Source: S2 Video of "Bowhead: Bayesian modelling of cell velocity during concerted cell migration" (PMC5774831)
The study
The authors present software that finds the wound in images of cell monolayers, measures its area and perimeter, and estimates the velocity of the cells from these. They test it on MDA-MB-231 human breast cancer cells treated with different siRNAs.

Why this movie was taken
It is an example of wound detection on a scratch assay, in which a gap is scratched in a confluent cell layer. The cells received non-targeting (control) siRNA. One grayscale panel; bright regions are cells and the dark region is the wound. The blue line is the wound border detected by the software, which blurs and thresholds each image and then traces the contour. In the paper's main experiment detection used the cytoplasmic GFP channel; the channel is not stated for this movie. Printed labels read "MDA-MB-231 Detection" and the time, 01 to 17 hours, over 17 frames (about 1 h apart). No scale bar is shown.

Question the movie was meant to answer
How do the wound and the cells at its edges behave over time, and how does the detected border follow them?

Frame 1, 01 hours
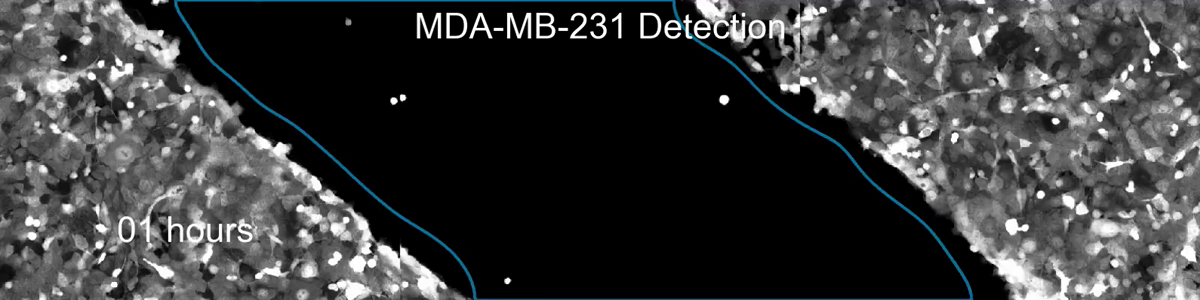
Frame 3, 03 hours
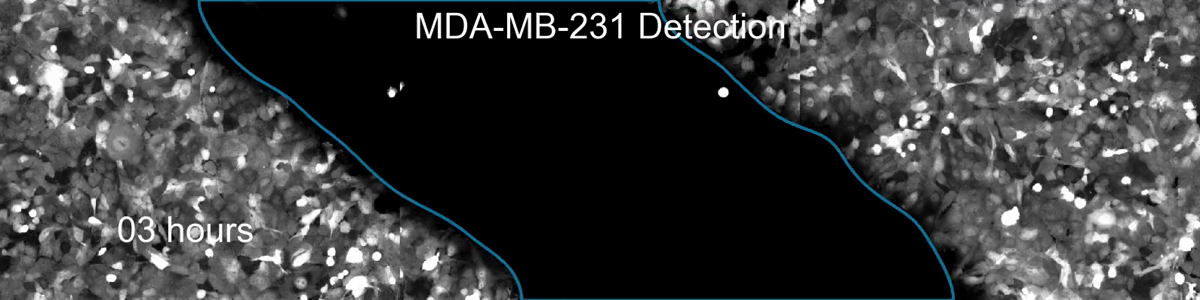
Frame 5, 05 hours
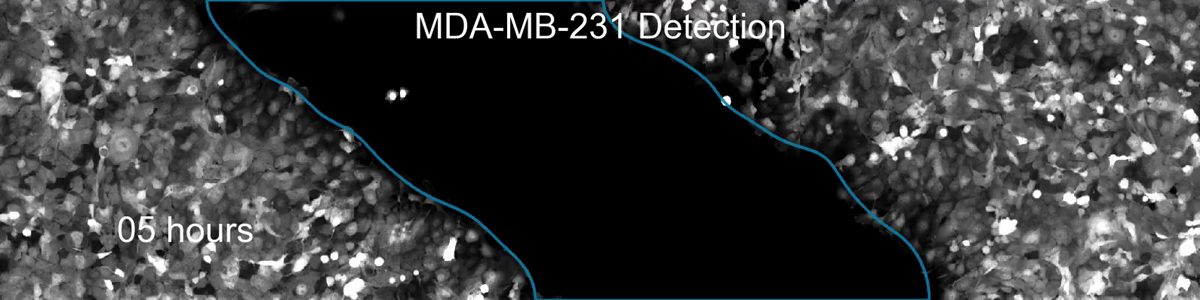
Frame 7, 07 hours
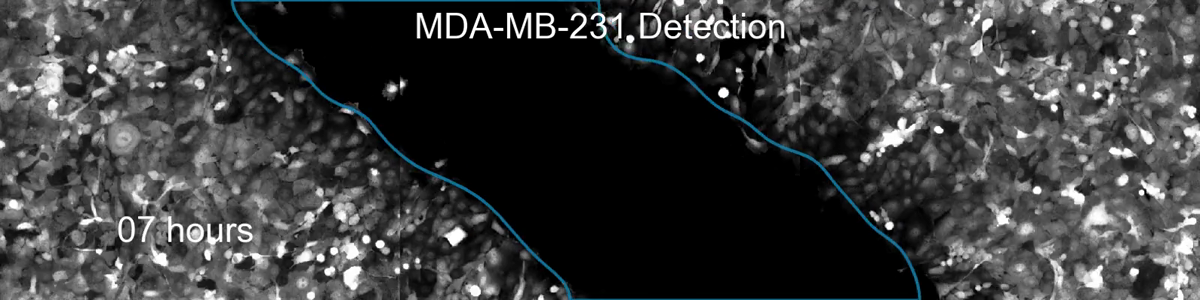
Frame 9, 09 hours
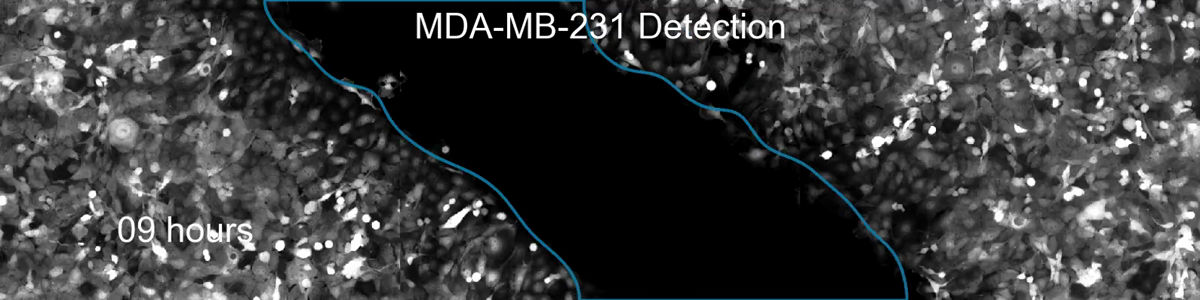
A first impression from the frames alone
A loose round cell stays still until the sheet reaches it, then drifts with the sheet, staying bright and round for the whole movie. Seen: relative to the giant cell on the left, this sphere hardly moves from 01 to 07 hours. The border passes it at about 05-07 hours. It then drifts slowly in the direction of the right sheet's advance, without spreading or dividing. Established: mitotic rounding normally lasts about an hour, and a dead cell with a ruptured membrane usually loses cytoplasmic GFP. Inference: it is an intact, poorly attached cell that the sheet picks up and carries. It would then act as an accidental passive tracer, reporting motion of the cells beneath it separately from its own crawling. The notes called it poorly attached but did not describe the onset of transport or its survival to the end.

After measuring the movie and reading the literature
Advancing cell sheet moves a loose round cell
In one movie of a scratched breast cancer cell layer, one of five bright bodies lying in the gap sat still until neighbouring cells reached it and then moved forward about half as far as those cells, so it looks moved by the sheet but is not a faithful marker of the sheet's motion; whether it was carried or crawled was not tested.

What cannot be tested comes first. The movie has no z information, no viability marker and one frame an hour, so it cannot show whether the body was dragged or crawled, or whether it was alive. The one coupling test possible failed to be specific: the body's hourly steps match those of neighbouring cells (r = 0.50), but match the opposite front nearly as well (0.43 and 0.36), as shared frame jitter would give.

When a cell layer is scratched, rounded cells are often left in the gap. The first reader proposed that one such cell lies still until the sheet reaches it and is then carried, acting as a passive tracer. The timing holds up. After registration on dozens of far-field patches, it moves 4.7 px over the first six hours, 2 px of it along the front's direction; two other gap bodies are equally still. The drawn border passes it at 4-5 h, but cell signal surrounds it only at about 7 h, and its first clear step follows between 7 and 8 h. By 17 h it has moved 30 px forward, whichever side serves as reference.

The rest needs correcting. Near cells advance about 56 px while it advances 30 px, gaining on it in 7 of 10 steps. Its first step runs sideways and one runs partly backwards. It is round until 10 h and oval afterwards. Its brightness is clipped, so constancy and viability cannot be argued from it. Five of five round bodies inside the sheet moved at least as far as their local flow estimate, so the lag is unlikely to come from the method. But as a tracer this body would underreport the sheet by about half.

The sequence was seen in 1 of 5 gap bodies. Two spread in place, one was gone by 2 h and one was too dim to follow. S1 Video has only gap bodies that change shape and split early.

The best reading is a weakly attached rounded cell, moved with slip by cells passing it (about 0.7). Crawling after contact is the main rival (about 0.2).

The paper mentions drifting cells in the wound only as something its contour tolerates; its figures track none. The nearest study I opened says particles above about 5 um are pushed away by a spreading monolayer (PMC5691206). What remains new is one body that was overtaken and moved more slowly than its neighbours: a minor case of a known kind.

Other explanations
1. Residual field movement: <0.03. About 30 px of motion against roughly 7 px difference between left and right references over frames 7-17. Single hourly steps are affected by jitter; the net is not.
2. Replacement by another body: <0.05. Steps at most 13 px, similar area; the abrupt round-to-oval change at frame 11 and hourly sampling leave a small doubt.
3. It attaches and crawls by itself after contact: about 0.2, raised because step coupling is not specific. For: oval shape, own pace, backward step. Against: no protrusion visible (saturation and resolution limit this), net direction is the front's.
4. Long mitotic arrest as the whole story: <0.05; round at least 10 h, no division seen; normal rounding of about an hour is established knowledge. Would not exclude dragging.
5. Fixed obstacle with cells flowing around: <0.05 in strict form since it moves about 30 px, though cells do largely overtake it.
6. Inert debris or bead: about 0.1, overlapping the best reading; no nuclear channel is shown.

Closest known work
PMC5691206 (opened, passages), nearest: a monolayer spreading over microparticles takes up small ones; particles above about 5 um are, in a preliminary remark, 'pushed away by the spreading film' and then behave like Brownian particles. Same: a sheet displaces a loose body on contact. Left as new: a probable cell rather than a bead, overtaken and moved forward at about half the neighbours' advance, in one case.
PMC6364505 (opened, passages): Dictyostelium cells pick up and move cargo on contact; differs in organism, cargo and lack of a sheet.
PMC7723264 (opened, passages): keratinocytes bypass immobile hair follicles; obstacle is fixed, in vivo.
PMC6305394 (opened, passages): scratch protocol in which debris is washed away.
PMC5431940 (not opened; abstract): detached MDA-MB-231 cells can be about 95% viable under drug treatment; bears on viability only.
Ten searches found no tracked loose cell being overtaken in a scratch assay; the search covers titles and abstracts only.

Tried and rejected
Single-landmark registration on the giant cell (match score 0.4-0.7 in shifted frames), replaced by many patches. Local flow from frame 5 (71 px against about 31 px), replaced by near cells from frame 7. Step correlation as evidence of coupling: rejected as non-specific, because the opposite front gives 0.43 and 0.36. Bias of the lag: in 5 of 5 round bodies inside the sheet the body moved at least as far as its local estimate, e.g. A (22,-40) against (21,-29), D (-25,+11) against (-11,+8); so the flow estimate tends to run low and does not create the main body's lag, but these estimates are rough and these bodies were never seen in the open gap. Brightness constancy dropped because of clipping. Persistence census in S1 Video gave two long tracks near the image edges, not used.

